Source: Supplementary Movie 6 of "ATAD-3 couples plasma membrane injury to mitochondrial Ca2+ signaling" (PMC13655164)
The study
The authors wound the epidermis of living adult C. elegans, mostly with a pulsed UV laser, and film calcium inside mitochondria to find which genes affect its uptake after injury. Worms are immobilised with levamisole on agarose pads.

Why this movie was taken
It follows an RNAi screen of inner mitochondrial membrane proteins. This animal had atad-3, which encodes a mitochondrial AAA+ ATPase, knocked down by RNAi restricted to the adult epidermis. Green is mito::GCaMP5, a calcium sensor in epidermal mitochondria, brighter when mitochondrial calcium rises. The wound is the large-scale type (about 10 µm across). Single panel, spinning-disk confocal; the field may include seam cells as well as the main epidermis. There are 123 frames; the first has no printed time and the last reads 120 s. The frame interval and the scale bar length are not stated for the movie (10 µm in related figures).

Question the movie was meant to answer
In an atad-3 RNAi animal, does the mitochondrial calcium signal change after a large laser wound, and if so when and where?

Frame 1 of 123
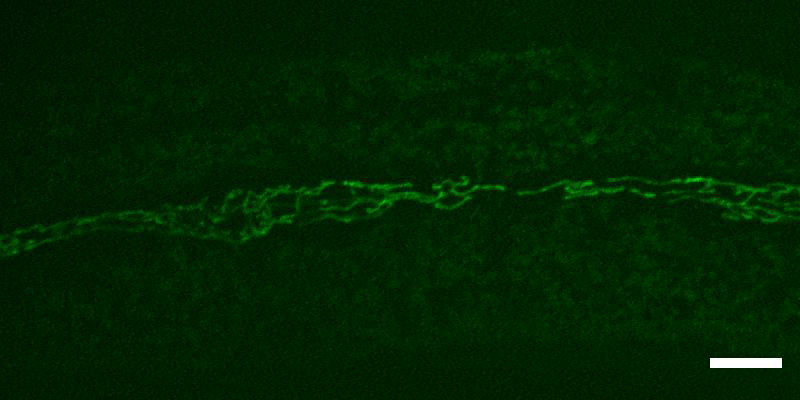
The epidermis of this adult worm is at rest, apparently unwounded: neither a lesion nor a focal calcium rise is visible. Most of the body is covered by hyp7, a thin syncytium with no internal membranes to stop a signal from spreading, and the seam runs lengthwise through it as a narrow strip. The thin, branched mitochondria confined to one such strip probably belong to the seam, whose cells fuse into their own syncytium before adulthood. On either side, mitochondria presumed to lie in hyp7 give only faint, mottled mito::GCaMP5 signal, consistent with low matrix calcium. The brighter seam need not hold more calcium, since sensor amount, mitochondrial density and focus also set brightness.

In earlier work, wounding this epidermis sent a calcium wave through the cytosol, and mitochondria took up some of it through the uniporter MCU, driven by the membrane potential of the inner membrane. The resulting burst of mitochondrial reactive oxygen species promoted actin-based closure. ATAD-3 spans the inner membrane and helps organise cristae and mitochondrial DNA, so its loss could alter uptake directly or by weakening that potential. The seam tubules still look elongated, so any knockdown effect has not grossly fragmented them. The wound will test whether matrix calcium can still rise.

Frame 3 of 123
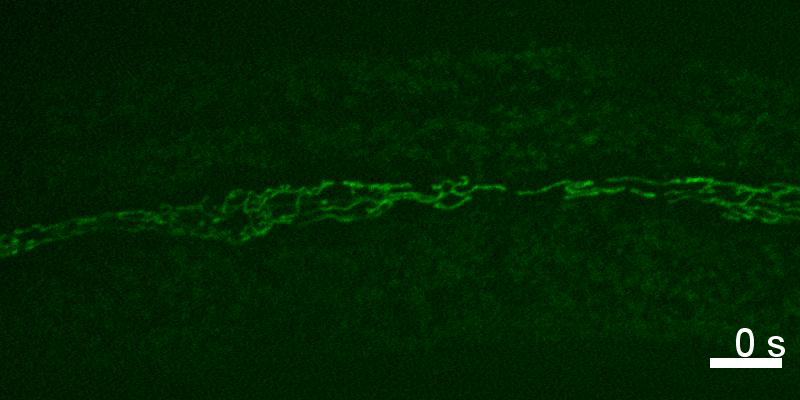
Matrix calcium stays at its resting level as the clock starts: the mito::GCaMP5 signal in the seam tubules and in the mottled hyp7 mitochondria beside them changes no more than frame-to-frame flicker. The 0 s label probably marks the laser pulse, but no lesion, tissue recoil or local brightening yet shows where, or whether, the epidermis has been hit. The seam mitochondria keep the same branches and gaps, so neither mechanical displacement nor abrupt fragmentation is visible.

This silence says nothing yet about ATAD-3. Even with normal uptake, calcium must first build up in the cytosol, because MCU is held nearly closed by its MICU gatekeepers at resting calcium, so the matrix should lag behind the wound. If the clock runs evenly to 120 s, frames are about 1 s apart, and these frames serve as the baseline for judging any later rise.

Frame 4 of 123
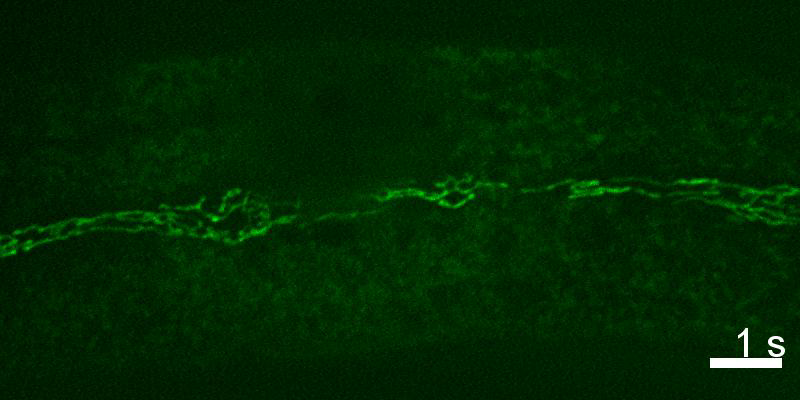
The laser has hit hyp7 just beside the seam, and a faint calcium response is already spreading through hyp7. Within about a second mito::GCaMP5 rises almost threefold above background in the hyp7 across the seam from the wound and nearly doubles on one flank of it, while hyp7 farthest along the body on that side is still at rest. Rising first near the wound is what a propagating signal would do. The rise is diffuse: dark gaps between the mottles brighten too, and no individual mitochondria light up. In another animal of this set that took calcium up promptly, hyp7 mitochondria near a large wound flared within half a second. The haze is therefore probably either sensor left in the cytosol, reporting cytosolic calcium, or weak uptake by unresolved mitochondria.

At the wound, a dim zone with a darker spot inside, about 4 µm wide if the bar is 10 µm, replaces the mottled signal, and the adjoining seam loses most of its tubules, leaving a thin, interrupted strand. Mitochondria there may be destroyed, bleached or tipped out of focus as the pressurised body is punctured. Seam tubules on one side nearly double in brightness along their whole visible length at once, while those across the gap change little. This fits tissue tilting into focus better than calcium spreading along the seam.

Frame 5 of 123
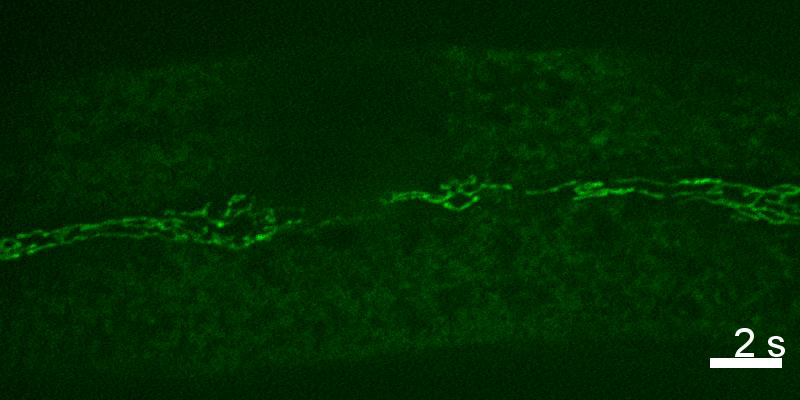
The faint calcium response keeps travelling through hyp7: by two seconds it has passed well beyond its position a second ago, roughly four bar lengths from the wound on one side, while the most distant visible hyp7 on that side is only beginning to change. The front advances by more than one bar length per second, or over 10 µm per second if the bar is 10 µm. Because the rise arrives later farther from the wound, a general focus change explains it poorly. It remains diffuse, and no hyp7 mitochondria flare around the injury, so calcium has probably spread through the cytosol without strongly filling the matrix.

The tissue is still settling mechanically. The thin seam strand crossing the damaged stretch has nearly disappeared, while the tubules on either side have shifted slightly along the body and, on one side, away from the wounded part of hyp7, as expected if the punctured body is losing pressure. Beside the gap, the seam tubules look patchier and no brighter than a second ago, with a few small bright spots. The patchiness could be the first sign of fragmentation, but a small tilt out of focus would also make continuous tubules look broken.

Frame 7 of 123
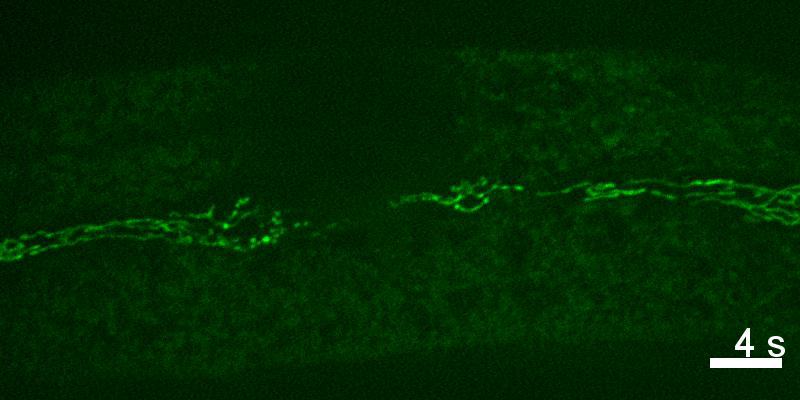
Seam mitochondria beside the wound are now breaking up or beading: on one side of the gap, branched tubules have become a row of separate round spots within about two seconds. A focus tilt, which I had left open, explains this less well, because the spots are crisp and tubules farther along the same strip stay continuous. In earlier work, wounding this epidermis caused rapid fragmentation in both hyp7 and the seam, and it depended on cytosolic calcium and the outer-membrane protein MIRO-1 (PMC7044169). Calcium entering near the damage could be driving it here, but osmotic swelling or direct laser injury could also round mitochondria. A few spots are brighter than the tubules they replaced, which could be local matrix uptake or the same sensor packed into a rounder shape.

The faint wave in hyp7 meanwhile completes its run. By about 3 s it reaches the farthest visible hyp7, and by 4 s the signal has levelled off above rest, already sinking slightly nearest the wound. It stays diffuse, with no flaring mitochondria, so strong matrix uptake has not followed the wave. Across the gap, tubules keep their form and mainly shift farther from the wound, so the tissue is still moving.

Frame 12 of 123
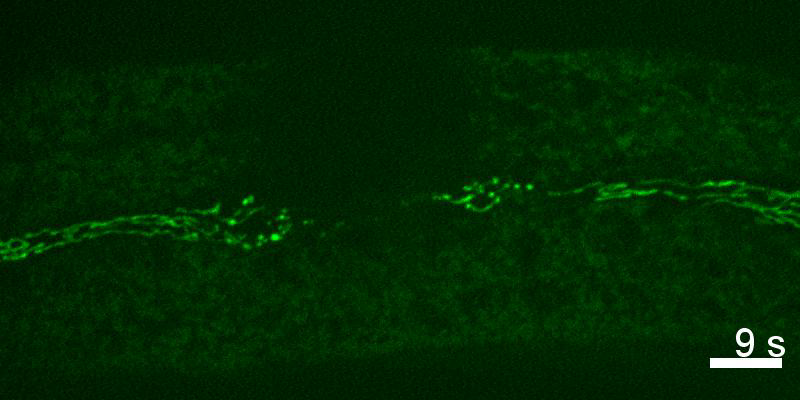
Fragmentation has now reached the seam mitochondria on both sides of the wound. Between 4 and 9 s, the branched tubules across the gap, which had kept their form, bead into separate round spots, while the thin strand at their wound-facing end fades. On the first side the spots persist and round up a little more. Farther along the seam in both directions, tubules stay long and continuous, so the trigger is local and probably weakens with distance, as expected for calcium or osmotic stress entering near the damage. Beading on both sides makes a one-sided focus tilt a still poorer explanation.

The diffuse hyp7 signal holds its raised level, easing only slightly, and no mitochondria there flare. A few seam beads are bright, but rounding concentrates the sensor. In earlier work, fragmentation after wounding was typical in mcu-1 mutants, which take up little matrix calcium, but much reduced without the calcium channel GTL-2 (PMC7044169). Fragmentation with a faint wave but no flare therefore fits calcium reaching the cytosol and not the matrix, as ATAD-3 loss could cause. The dim zone widens by about a sixth as the weak signal along its borders fades, and tissue movement has slowed to a drift.

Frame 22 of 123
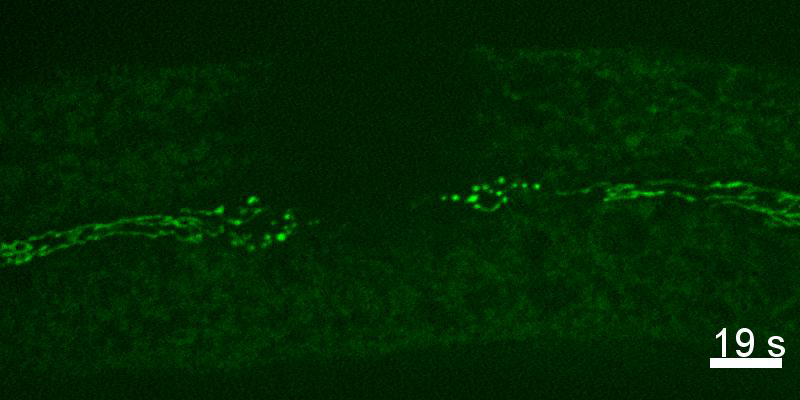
Hyp7 keeps the raised, diffuse signal left by the wave about 19 s in, with only a slow decline, and still shows no flare of individual mitochondria. Calcium in the cytosol may be staying high, or the sensor may be releasing it slowly; this signal cannot say which. Intact seam tubules also hold steady, but that is weak evidence: in a same-set wild-type animal, seam mitochondria stayed flat while hyp7 mitochondria beside a small wound flared.

Fragmentation has slowed. It was fast before 9 s; since then the beaded stretches have gained little ground, and tubules farther along the seam remain largely continuous. The main change is on the side that beaded later, where the remaining short pieces resolve into rounder, separate spots. A few look brighter, but again rounding can account for that. A boundary that barely advances for 10 s suggests a brief or steeply local trigger within the seam. Spots on both sides drift together along the body, so this is mainly whole-animal movement. The longer hyp7 mitochondria stay quiet despite the wave, the better impaired uptake fits.

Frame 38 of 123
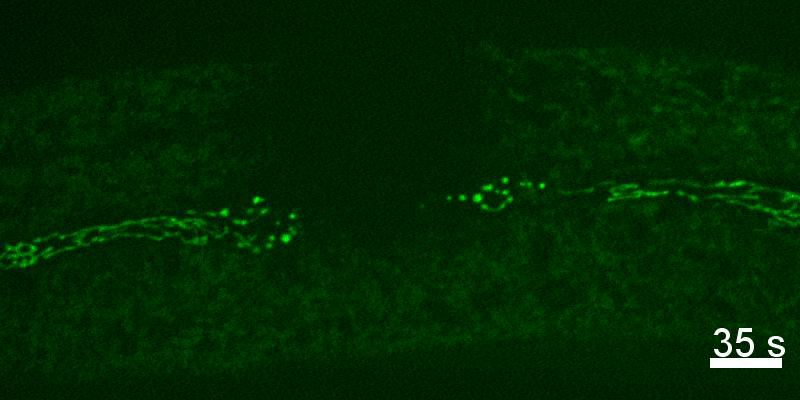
The injured epidermis changes only slowly from 19 to 35 s. The diffuse hyp7 signal stays above rest across the seam from the wound and sags beside the dim zone, while no hyp7 mitochondria flare and the intact seam tubules stay level. A merely delayed uptake is becoming less likely, though a later rise is still possible: in two other animals of this set, a similar haze spread early and most hyp7 mitochondria brightened only after more than a minute.

Most seam mitochondria keep their shape, and a curved piece among the beads remains unbroken. Fragmentation has not wholly stopped, however: farther along, within an otherwise tubular stretch, one short tubule is necking into two blobs. Most beads persist individually while drifting slightly along the body; only the faint spots facing the wound fade, through loss of focus, bleaching or damage. Because the beads keep their matrix sensor, their inner membranes have probably not ruptured, but that does not show they still hold the potential needed to pull calcium in. Losing ATAD-3 could weaken that potential or uptake itself, and this signal cannot separate the two. The dim zone shows no closure.

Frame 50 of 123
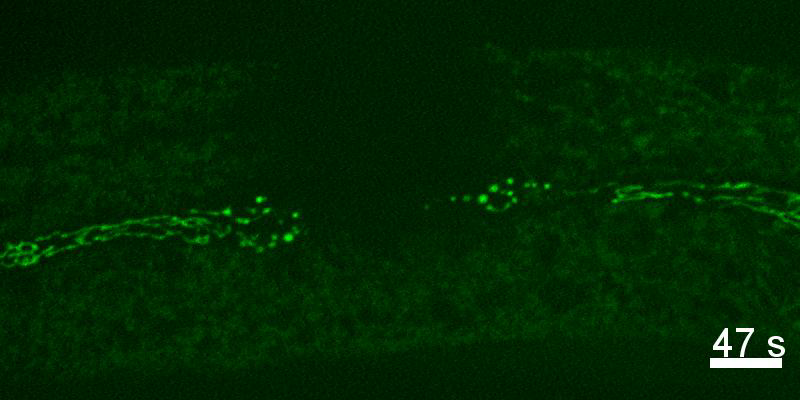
The epidermis largely holds its state from 35 to 47 s: the diffuse hyp7 signal remains above rest across the seam from the wound, slightly dimmer than before in places, and no hyp7 mitochondria flare. Gradual bleaching, focus drift or slow calcium removal could explain the dimming. The beads keep their arrangement as they drift a little along the body, none visibly rejoin into tubules, and the dim zone does not shrink. Farther along the seam, the short tubule that was necking has become two separate round spots by about 43 s, so fragmentation still continues here and there well after the fast phase. The faintest wound-facing spot is still present, so the fading I noted there is not a steady loss and may be partly a focus effect.

The absence of a mitochondrial flare fits impaired uptake after ATAD-3 loss without proving it. One further caution is that GCaMP dims in acid, so a matrix that acidified as its inner membrane lost potential could hide a small calcium rise. The beads' steady brightness argues against a large ongoing pH change, but not against an earlier one.

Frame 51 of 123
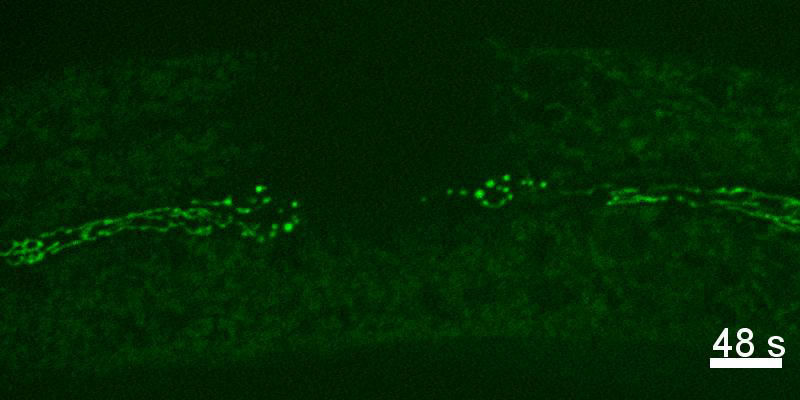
The epidermis shows no matrix calcium response at 48 s; what changes is the position of the seam. Within one second, the seam next to the wound shifts sideways, mostly on the side that beaded first and much less across the gap, with a slight slide along the body. Beads and neighbouring tubules move together and keep their spacing, so the tissue is flexing as a unit and these mitochondria are not being transported individually. A small residual body-wall muscle contraction is a likely cause, since levamisole holds muscle contracted without abolishing every twitch; further settling of the punctured body is also possible.

mito::GCaMP5 stays level through this jolt in the beads, tubules and hyp7, so the movement brings no detectable uptake. The beads neither rejoin nor scatter, and the boundary with intact tubules holds, suggesting that the fragmented mitochondria remain held in place within the seam. One frame adds little to the case about ATAD-3.

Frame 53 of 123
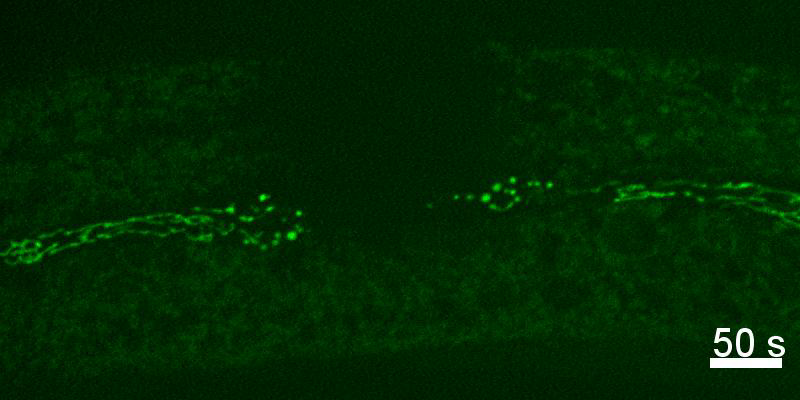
The epidermis recoils from its jolt between 48 and 50 s, with no new calcium response. The seam, which had jumped about 1.4 µm toward the wounded part of hyp7 if the bar is 10 µm, swings back over two frames to its original line. Both beaded ends are left only slightly farther along the body than before. A quick displacement that reverses within about two seconds looks like a brief twitch, most likely of body-wall muscle incompletely silenced by levamisole, although the muscle itself is not visible here. The movement is largest beside the wound, where the punctured body wall may give more easily. The gap between the two ends barely changes, so the twitch gives no evidence of closure.

mito::GCaMP5 stays within flicker in the beads, intact tubules and hyp7, so the raised hyp7 level is insensitive to this movement. The curved piece among the beads is still continuous, and the rest of the beaded pattern is preserved. The interpretation of ATAD-3 loss is unchanged.

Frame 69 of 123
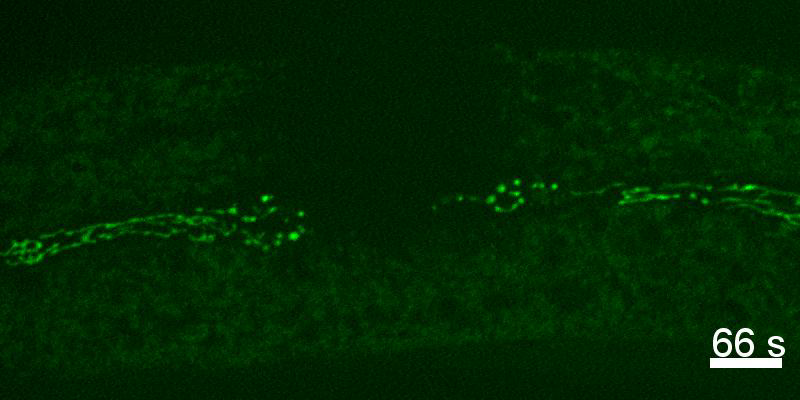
The epidermis stays mechanically quiet from 50 to 66 s, with no new calcium response. The diffuse hyp7 signal across the seam from the wound remains clearly above rest, and neither hyp7 nor seam mitochondria flare. Both beaded ends drift slightly the same way along the body and the dim zone does not shrink, so there is no sign of closure.

The curved piece among the beads is still a continuous arc. A few wound-facing beads near it dim while their neighbours stay crisp, through a small focal tilt, bleaching or damage to those mitochondria. Farther along, the two round spots within an otherwise tubular stretch persist, and a third has become distinct on the neighbouring tubule, so beading is still creeping through that stretch. In earlier work, fragmentation around laser wounds continued for 5-10 min, out to 50-70 µm (PMC7044169).

More than a minute after wounding, impaired uptake after ATAD-3 loss remains plausible. A very slow uptake is not excluded, because in other animals of this set most hyp7 mitochondria brightened only later than this.

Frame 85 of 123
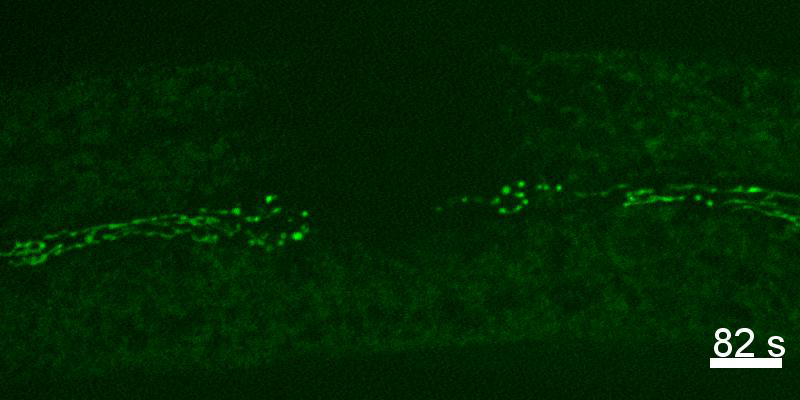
The epidermis holds its post-wound state from 66 to 82 s: the diffuse hyp7 signal across the seam from the wound stays above rest, and no mitochondria in hyp7 or the seam flare. The seam on both sides of the wound slides slightly the same way along the body, its two ends nearly keeping their separation. That is residual whole-body drift, not the wound edges drawing together, and the dim zone shows no closure.

Beads remain separate, and the round spots farther along keep their place within the tubular stretch. The curved piece among the beads thins in its middle until only a faint bridge joins two swelling ends. Its neighbours stay crisp, so slow pinching explains this better than focus. Most beads therefore formed within seconds, but some mitochondria close to the wound are still dividing more than a minute later. None refuse. In earlier work, wounded epidermal mitochondria stayed fragmented for several hours and recovered by 24 h (PMC7044169), so the lack of refusion here need not reflect ATAD-3 loss.

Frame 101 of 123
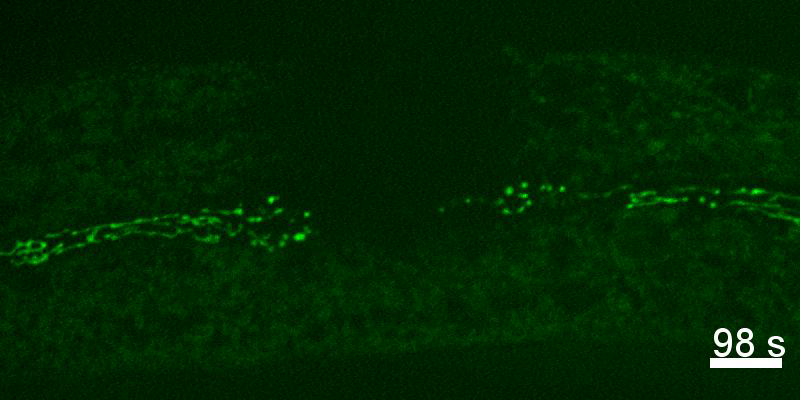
The epidermis stays in its post-wound state from 82 to 98 s: the diffuse hyp7 signal remains above rest across the seam from the wound, some patches dimming marginally, and no mitochondria flare. Both seam ends creep slightly the same way along the body without approaching each other, and the dim zone shows no closure.

The seam mitochondria are still fragmenting slowly. The last bridge in the curved piece disappears, leaving two separate spots, and the thin tubule linking this beaded group to the tubules farther along looks increasingly broken, though its weak signal makes focus a possible alternative. Many distant tubules remain elongated. In other cells, severe loss of inner-membrane potential often fragments mitochondria, so their shape argues mildly against a complete collapse throughout the seam. A partial loss, or a defect in uptake itself, would still fit ATAD-3 depletion. The seam's shape cannot vouch for hyp7, however, where the wound probably lies and where individual mitochondria are poorly resolved.

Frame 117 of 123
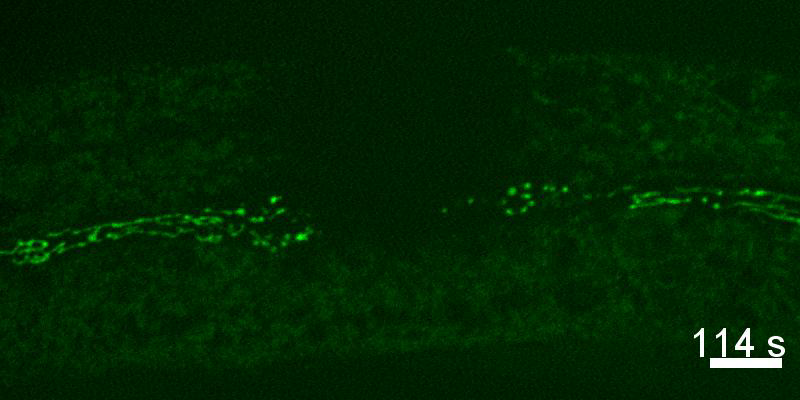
The epidermis remains in its post-wound state from 98 to 114 s, with no new calcium response: the diffuse hyp7 signal across the seam from the wound still sits above rest, and no mitochondria flare in hyp7 or the seam. Both seam ends creep the same way along the body and keep their separation, and the dim zone shows no closure. The wound-facing bead of the group across the gap goes on fading gradually while its neighbours persist. Local damage, bleaching or a slow focal shift could each explain that, so it is not evidence of calcium leaving the matrix.

Nearly two minutes without a mitochondrial flare fits impaired uptake after ATAD-3 loss, but the tissues are not equally informative. hyp7 and the seam are separate syncytia, and the seam may receive less wound calcium, or a different degree of knockdown, than hyp7. hyp7 is therefore the more telling tissue, and there a faint diffuse rise did spread early. What is missing is bright uptake by individual mitochondria, although poor resolution in hyp7 could hide a modest matrix rise within the haze.

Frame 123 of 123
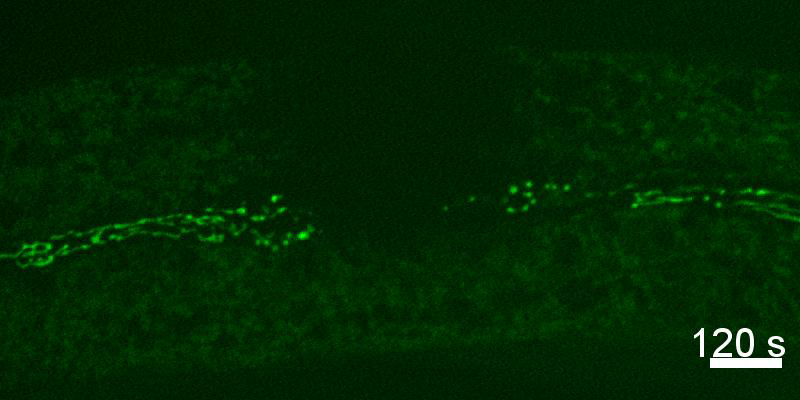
The epidermis ends the movie at 120 s without a flare of mitochondrial calcium. A brief twitch at about 115 s jerks the beaded seam toward the wounded hyp7 and it springs back within a second or two, with no effect on mito::GCaMP5. The beads stay separate and the dim zone does not close.

Across the whole movie, two responses followed the injury. A faint, diffuse rise swept through visible hyp7 within about 3 s and left the part across the seam from the wound above rest to the end. Seam mitochondria beside the wound beaded within about 9 s, and scattered tubules kept breaking more slowly afterwards. Yet no individual hyp7 mitochondria lit up, as they did in other animals of this set. A spreading haze with fragmentation but no flare fits calcium reaching the cytosol but little of it entering the matrix, as expected if ATAD-3 loss impairs uptake or the potential that drives it. That remains an inference: the haze may include weak matrix uptake, and osmotic or laser damage could also cause beading. Cytosolic calcium and inner-membrane potential measured alongside would separate these.

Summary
Wounding usually sends calcium through the epidermal cytosol, and mitochondria take some up through MCU, driven by their membrane potential. Before injury, presumed seam mitochondria form branched tubules beside faint, mottled hyp7 mitochondria. By about 1 s the laser has opened a dim zone in hyp7 and interrupted the adjoining seam. A faint, diffuse mito::GCaMP5 rise then spreads through hyp7, arriving later farther from the wound and reaching the ends of the field by about 3 s. It roughly doubles or triples the resting signal in many places and is still above rest across the seam from the wound at 120 s. Dark gaps brighten along with the mottles and no individual mitochondria flare, so this is probably mostly sensor reporting cytosolic calcium.

Seam tubules on one side are beaded by 4 s, and those across the gap by 9 s; a few more break up slowly until the end. Brief twitches at 48–50 s and about 115 s reverse, and the dim zone does not close. A cytosolic wave with fragmentation but without a mitochondrial flare could mean that ATAD-3 loss weakens MCU-dependent uptake or the potential driving it. That is an inference, since cytosolic calcium and potential were not measured.

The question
The signal changes, but not as strong mitochondrial uptake. Frames 1 and 3 give the baseline; frames 4, 5 and 7 show the faint hyp7 rise spreading from the wound and levelling off. Through frame 123, no hyp7 mitochondria become bright. In other animals of this set, hyp7 mitochondria flared around a large wound within half a second, and in two of them most mitochondria elsewhere brightened only after more than a minute. Seam tubules on one side nearly double at frame 4, but at once, along their whole length and on one side only, which points to focus. The seam is also a weak test, since it stayed flat in a wild-type animal whose hyp7 mitochondria flared after a small wound.

The movie therefore argues against a large matrix wave in the visible tissue up to 120 s. It cannot exclude weak matrix uptake within the haze, uptake in the dim zone, or uptake beginning later, and one animal cannot show that ATAD-3 loss is the cause.

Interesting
1. The early hyp7 haze makes a missing calcium signal an unlikely reason for the quiet mitochondria. A similar haze spread at a comparable pace in two other animals of this set while most mitochondria stayed dark. The spread is clear; that the sensor sits in the cytosol is a guess. A cytosolic red calcium indicator imaged together with mito::GCaMP5 would test it.

2. Fragmentation is fast beside the wound and slow farther out. Close beads form within 9 s, one distal tubule becomes two spots by 43 s, and a curved piece near the wound splits between 66 and 98 s. In earlier work, wound-induced fragmentation needed MIRO-1, was reduced without GTL-2, and was typical in *mcu-1* mutants (PMC7044169), so it need not require matrix uptake. Confidence is moderate, as focus could mislead. Z-stacks with a calcium-insensitive matrix marker, with and without *miro-1*, would test it.

3. The dim zone reaches about three and a half bar lengths along the body by 19 s, much wider than the dark spot at its centre, and persists. Mitochondria there may be destroyed, bleached or out of focus. The zone is clear, its cause is not. Z-stacks with membrane and matrix markers, plus a bleach-only control, would distinguish these.

